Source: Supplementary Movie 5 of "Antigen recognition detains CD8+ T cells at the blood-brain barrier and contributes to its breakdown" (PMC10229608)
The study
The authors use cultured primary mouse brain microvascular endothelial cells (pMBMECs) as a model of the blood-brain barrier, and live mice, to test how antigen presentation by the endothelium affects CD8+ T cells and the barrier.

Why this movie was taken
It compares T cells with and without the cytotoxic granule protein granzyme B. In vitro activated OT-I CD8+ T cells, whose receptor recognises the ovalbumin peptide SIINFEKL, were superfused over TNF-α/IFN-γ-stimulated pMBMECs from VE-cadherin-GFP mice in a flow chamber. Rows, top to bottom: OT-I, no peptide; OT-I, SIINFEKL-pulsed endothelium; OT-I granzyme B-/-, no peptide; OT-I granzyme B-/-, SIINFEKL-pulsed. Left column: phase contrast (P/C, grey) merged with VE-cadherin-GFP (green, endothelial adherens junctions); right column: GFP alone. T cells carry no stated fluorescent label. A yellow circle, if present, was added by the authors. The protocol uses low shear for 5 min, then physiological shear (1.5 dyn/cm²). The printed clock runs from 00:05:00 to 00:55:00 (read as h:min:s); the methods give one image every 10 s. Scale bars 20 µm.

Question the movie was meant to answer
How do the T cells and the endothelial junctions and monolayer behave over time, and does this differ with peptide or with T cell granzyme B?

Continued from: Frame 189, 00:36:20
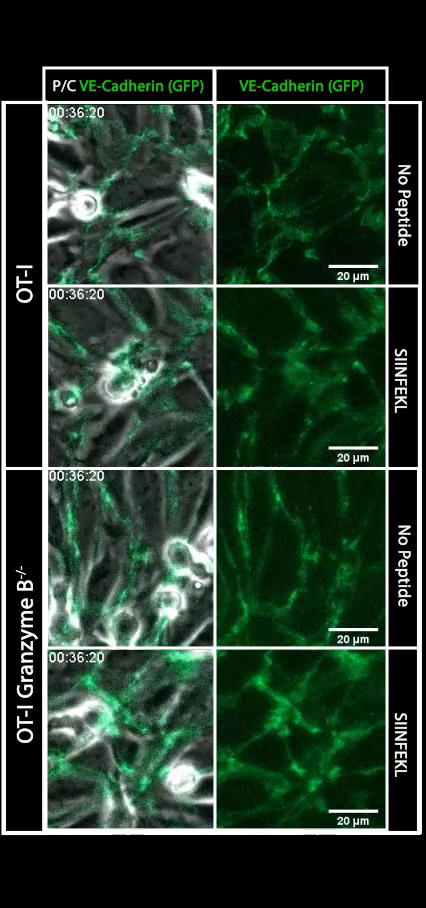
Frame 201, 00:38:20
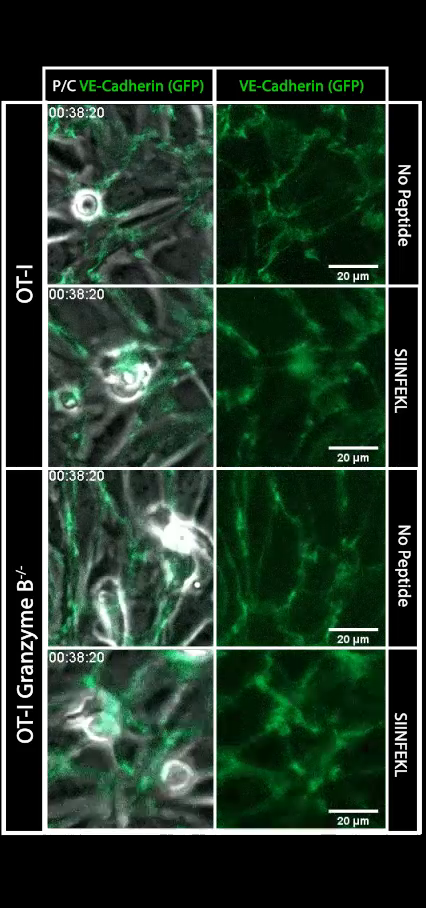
The injured endothelium under wild-type T cells on SIINFEKL is condensing. The thick-rimmed body rounds up, its side vesicles shrink or merge into it, and VE-cadherin-GFP gathers beside it from loose strands into a compact, hazy spot. This strengthens the idea of a contracting, probably dying endothelial cell pulling its junctions inward, although a T cell rounding on top could contribute. The strand on the cell's far border fades further, losing about a third of its mid-length contrast in two minutes, and the GFP haze is leaving the ground the cell used to cover. Junctions between the neighbours themselves persist, so the loss is confined to the shrinking cell's border.

Granzyme B-/- T cells on SIINFEKL reshape in place without coarse blebbing, and the VE-cadherin network there is stable. Their sudden dimming at 38:20 coincides with blurring of the whole field, so it is probably focus, not flattening.

Without peptide, granzyme B-/- T cells stay mobile. One stretches into a loop roughly 25 µm long; another spreads, elongates and leaves its junction, which remains, as a bright cell moves in from the edge and crowds its neighbour. One wild-type cell leaves the field, but the compact ring stays put for two minutes, again showing arrest without antigen.

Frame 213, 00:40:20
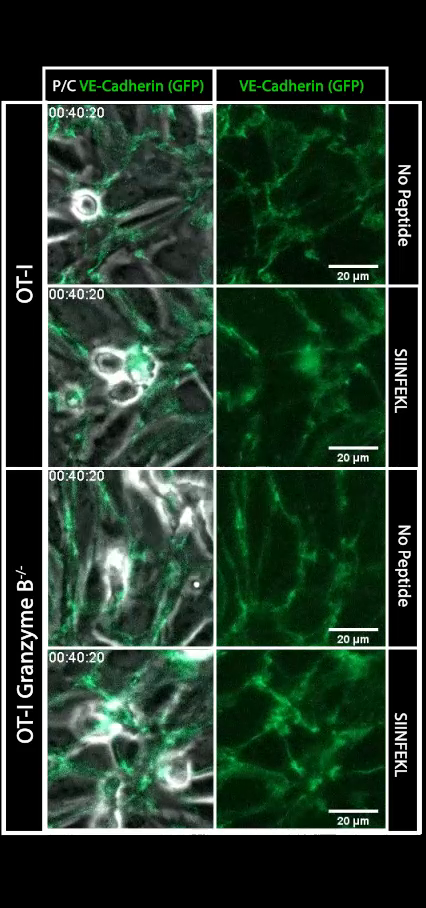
The endothelial injury under wild-type T cells on SIINFEKL now resolves into separate cells. From about 38:40 the thick-rimmed body opens into two smooth, dark-centred rings, probably T cells, pressed against a rounder body with a beaded edge that carries the hazy VE-cadherin-GFP spot. This body is probably the contracted, blebbing endothelial cell with its junction protein drawn in. The smooth rings suggest that at least one T cell I thought might have broken down had only flattened or slipped beneath, and has rounded up again. The monolayer's junctional mesh is now opening here: the far-border strand has disappeared at its weak corner and is faint beyond it, and the ground the cell has vacated is nearly free of VE-cadherin-GFP, although the neighbours' own strands remain.

Granzyme B-/- T cells on SIINFEKL sharpen again by 38:40, confirming the focus lapse. The upper one then breaks up its ring in place, probably by flattening; no endothelial cell condenses and junctions persist.

Without peptide, the looped granzyme B-/- T cell advances about 13 µm and contracts into a bright front, while the crowded pair spreads toward the edge over intact junctions. The wild-type ring stays arrested.

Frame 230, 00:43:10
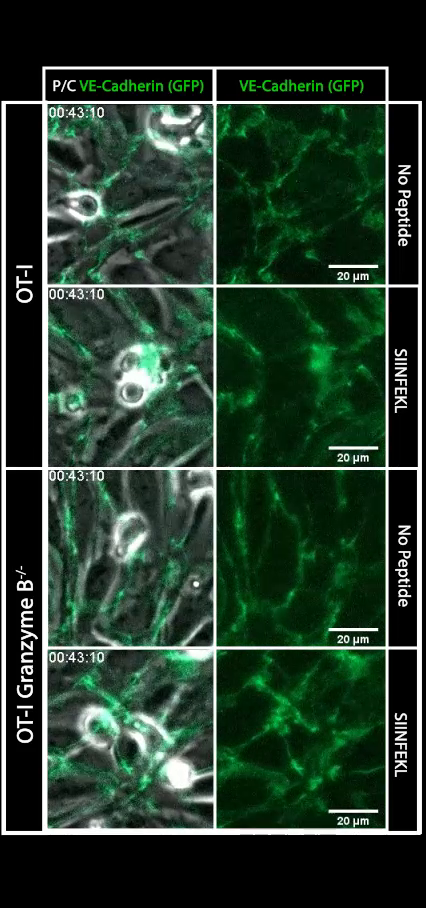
The wild-type T cells on SIINFEKL now tighten around the injured endothelial cell as it breaks its junction on one side. By about 41:50 the VE-cadherin strand on its far border has gone, leaving no GFP bridge across roughly 20 µm between the neighbours' corner and the contracted cell, while the neighbours' own strands persist. This is local junction disruption, but whether the vacated ground is bare or covered by a thin neighbour cannot be told. The upper ring shifts about 8–10 µm onto the rounded body while the lower one rounds and brightens. The hazy VE-cadherin-GFP spot moves about 4–5 µm away from the lost strand and lengthens slightly, and a dark, bleb-like bump appears on the body's far side by 42:40. The endothelial cell is probably still contracting, with T cells adhering to it or being pulled along.

Granzyme B-/- T cells on SIINFEKL remain able to remodel: the upper one restores its ring, the right one contracts into a compact, very bright body, and fragments between them open into a broad arc. A lower cell crawls out of the field, so restraint is again incomplete. No endothelial cell condenses and junctions hold.

Without peptide, a granzyme B-/- T cell stretches, trailing a small knob, then contracts about 15 µm farther on as its neighbours mostly leave. The wild-type ring stays arrested while a newcomer spreads in from the edge.

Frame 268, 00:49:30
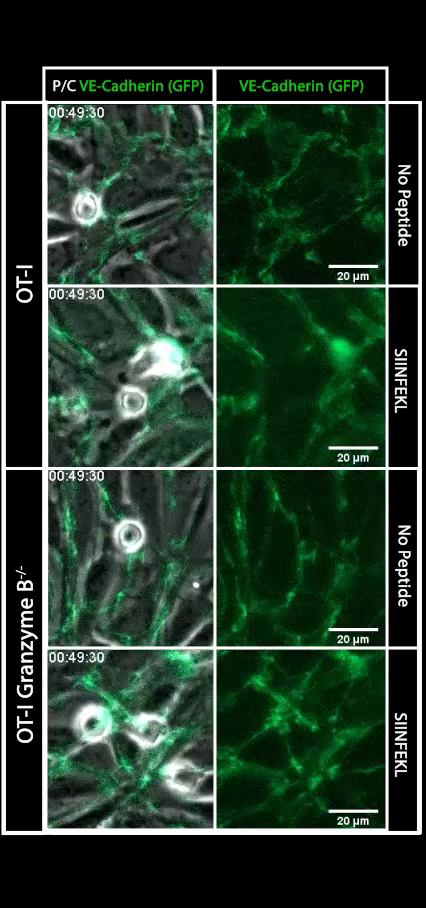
On SIINFEKL-pulsed endothelium, the injured endothelial cell facing wild-type T cells now rounds up and pulls away from one of them. By 45:20 its beaded edge gives way to a smoother, very bright, taller body, and the hazy VE-cadherin-GFP condenses into a smaller, brighter spot that shifts about 8–9 µm toward the junctions on its intact side. The lower T cell stays near its original position as a single ring, so the two separate; a small dark remnant stays behind between them. The upper T cell remains attached, visible as a ring at 46:20 before its outline opens. This fits an advanced, probably apoptotic contraction, with the remaining junctions tethering the body. VE-cadherin strands still reach it on that side, but the lost far-border strand does not re-form, and the vacated area stays free of junctional VE-cadherin.

Granzyme B-/- T cells on SIINFEKL only reshape: one opens and recloses its ring, while the brightest spreads. No endothelial cell condenses.

Without peptide, a wild-type T cell crawls roughly 50 µm, brushing past the arrested ring before leaving. The granzyme B-/- cell rounds up and stops, so late arrest is not antigen-specific.

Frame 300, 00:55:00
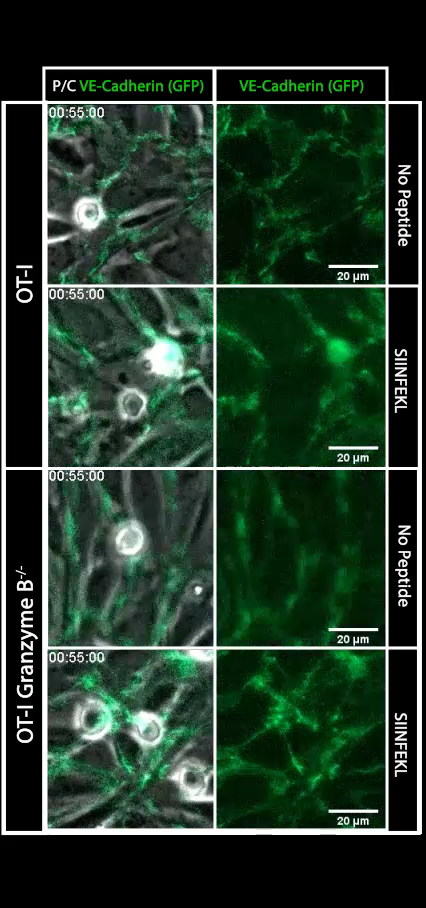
On SIINFEKL-pulsed endothelium facing wild-type T cells, the injured endothelial cell finishes the movie as a compact, bright, rounded body that stays attached. Its VE-cadherin-GFP remains a condensed spot joined to surviving strands on one side. On the other, the missing junction strand has not been rebuilt, leaving a break of roughly 20–25 µm in the VE-cadherin mesh; the ground there looks smooth, with one dark remnant, and could be bare or thinly covered by a neighbour. The attached T cell's outline shrinks against the body by 52:10, leaving only small dark knobs; T cell flattening or endothelial blebs could explain these. The lower T cell dims and shrinks, then widens into a ring again in place, so it is probably alive and changing its contact.

Granzyme B-/- T cells on SIINFEKL also hold position, one closing into a compact ring, yet the endothelium beneath stays spread and its junctions persist. The contrast supports granzyme B-driven killing, probably through caspases, but rests on one injured cell and no death marker.

Without peptide, a granzyme B-/- T cell enters, crawls roughly 25 µm in 100 s and leaves by 54:00, while one round cell of each genotype stays arrested. The late softening of the knockout field's junctions is defocus.

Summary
Activated OT-I T cells attach to inflamed brain endothelium and crawl, probably by actin-driven protrusion and integrin turnover; recognising peptide on MHC class I should add restraint and trigger granule release. Without peptide, T cells of both genotypes repeatedly spread, contract and crawl, often leaving the field, though some arrest. On SIINFEKL-pulsed endothelium, both genotypes mostly reshape in place.

Under wild-type T cells with SIINFEKL, an endothelial patch roughens in two waves, the first from about 17:00 to 19:30 and the second from about 24:00, coarsest near 26:00 and finer by 28:10. From 35:00 it gathers into a blebbed body that separates from one T cell by 49:30 and ends compact and bright at 55:00, with VE-cadherin-GFP condensed into it. The junction strand on its far border weakens at one corner between 32:30 and 34:40, has gone by about 41:50 and does not re-form, while strands between the neighbours persist. Granzyme B-/- T cells cause no such collapse, and the VE-cadherin network beneath them persists. The initial GFP jump and blank panel are recording effects.

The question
The movie answers partly. Peptide restrains T cells of either genotype, but only relatively: some arrest without it (36:20, 55:00) and some still move with it. Endothelial injury and local junction loss appear only where wild-type T cells meet SIINFEKL (compare 11:10, 28:10, 36:20, 43:10 and 55:00). With granzyme B-/- T cells on SIINFEKL, the monolayer stays spread and its junctions persist at 28:10, 36:20 and 55:00. This supports granzyme B-dependent killing, but from one small field per condition, one injured cell and no death marker. The break in the VE-cadherin mesh spans roughly 20–25 µm; whether it is a leaky hole or is covered by neighbours cannot be seen. In the study's companion movie of wild-type T cells on SIINFEKL-pulsed endothelium, retracting endothelial cells with beaded edges leave large, smooth areas that look bare, so an open gap is plausible.

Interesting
First, injury unfolds over more than 30 minutes, in two bursts with a quiet spell between, then condensation. This could reflect partial membrane repair and accumulating hits before caspase commitment: in tumour targets, OT-I cells deliver serial, reversible perforin hits that add up to death (PMC8410835). The sequence is fairly clear; the mechanism is a guess, and T cells moving underneath could contribute to the bursts. Calcium, caspase-3 and propidium iodide imaging, with caspase inhibition, would test it.

Second, the collapsing cell stays attached under flow while its VE-cadherin gathers beside surviving strands on one side only. Neighbours may tether it and seal beneath it, as epithelial neighbours do with protrusions and an actomyosin purse-string around an apoptotic cell (PMC7810754). Tethering is plausible and sealing unproven. Mosaic membrane labels, actin imaging and a fluorescent tracer would show whether the barrier closes.

Third, T cells on SIINFEKL lose their bright halo: a wild-type cell beside the injury by 31:00, and a granzyme B-/- cell by 28:10. Smooth rings reappear at the wild-type site by 40:20. In this endothelial model, T cells turn from phase-bright to phase-dark as they cross, and both uncompleted and reverse crossing are recognised (PMC11999694), but reversible flattening could look the same. I am unsure which, because identities were not tracked; labelled T cells and confocal z-stacks would decide.

